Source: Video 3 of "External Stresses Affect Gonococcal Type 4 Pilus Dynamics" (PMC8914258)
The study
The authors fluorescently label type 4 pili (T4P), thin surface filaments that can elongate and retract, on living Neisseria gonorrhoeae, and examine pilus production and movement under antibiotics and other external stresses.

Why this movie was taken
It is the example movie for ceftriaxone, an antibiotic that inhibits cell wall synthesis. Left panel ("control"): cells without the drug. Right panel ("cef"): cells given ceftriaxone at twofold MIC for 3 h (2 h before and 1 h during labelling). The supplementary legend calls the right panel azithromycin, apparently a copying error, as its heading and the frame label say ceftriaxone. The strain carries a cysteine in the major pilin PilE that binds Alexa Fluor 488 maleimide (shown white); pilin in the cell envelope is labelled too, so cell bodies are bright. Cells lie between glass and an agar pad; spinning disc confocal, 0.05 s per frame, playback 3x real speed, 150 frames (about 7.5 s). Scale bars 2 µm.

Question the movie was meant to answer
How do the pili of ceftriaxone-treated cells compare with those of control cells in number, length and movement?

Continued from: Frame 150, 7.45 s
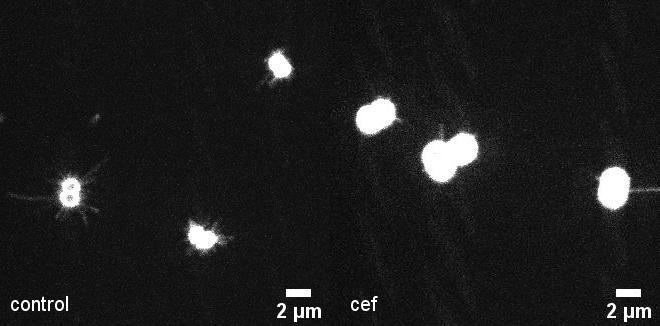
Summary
*Neisseria gonorrhoeae* extends type 4 pili by polymerising PilE from its inner membrane and retracts them back into it; in other work PilF and PilT drive these two phases (PMC3691265). Both populations cycle pili throughout, and from the first 0.3 s pili on the same cell lengthen and shorten side by side, which suggests that each machine switches independently. At 0.00 s, treated cells are larger but about as piliated as controls. Over the next seconds they withdraw more pili than they rebuild: the joined pair is nearly bare by 3.05 s, while the single wide cell still starts two pili around 2.7–3.05 s. The far pair makes two by 3.45 s and takes one back by 3.85 s, grows an upper pilus to 5.45 s and withdraws it by about 6.5 s, and builds another in the groove between its cells from about 6.2 s. The joined pair lengthens a junction pilus from about 6.8 s. Control cells do the same with longer filaments, including a 1.2 µm shortening around 6.45 s. No cell body is pulled along, but agar holds the cells, so anchoring cannot be judged.

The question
The movie answers this partly. Movement is clearest: treated pili extend at about 0.8 µm/s and retract at about 1 µm/s, close to controls (about 0.9 and 1.1 µm/s), with the fastest near 2 µm/s. In other work, single gonococcal pili retract at about 2 or 1 µm/s (PMC3691265). Number starts similar and then diverges: pili longer than 0.7 µm, summed over three cells or pairs, fall from about 19 to 6 in treated cells and from about 26 to 20 in controls between the first and last second. Most treated pili are also shorter, rarely above 1.3 µm, whereas controls often exceed 2 µm. The single wide cell is an exception, with a pilus out of view from about 1.9 s. Saturated envelopes, a thin focal plane and this small sample prevent a firm estimate. The same control cells appear in the azithromycin movie, and another untreated field contains three bald cells among eleven, so cell-to-cell variation is large.

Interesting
1. Treated cells lose about two thirds of their visible pili during 7.5 s of imaging, against about a fifth in these controls and a third in another untreated field. Focus stays constant and fading is slight, so neither explains it. Illumination may tip weakened cells towards retraction. The loss is clear; the cause is a guess. Vary light dose, and image with longer gaps.

2. Treated bodies measure 3.5–5.1 by 2.6–3.3 µm against 2.3–2.7 by 1.8–2.0 µm. Enlargement is fairly likely, though saturation adds some width. Controls are also diplococci, so pairing does not show failed division. Treated envelopes also stay saturated while one control resolves into two rings: they may hold more PilE, or a damaged envelope may admit dye to other thiols. Use a membrane dye and a strain without the PilE cysteine, unsaturated.

3. The single wide cell's side pilus grows from about 1.7 µm past the edge of view between 1.3 and 1.9 s, then keeps one straight direction to 7.45 s while its other pili come and go. It may be anchored, or its motor stalled. Persistence is clear, though length changes beyond view are hidden. Use a wider field, and compare a *pilT* mutant.

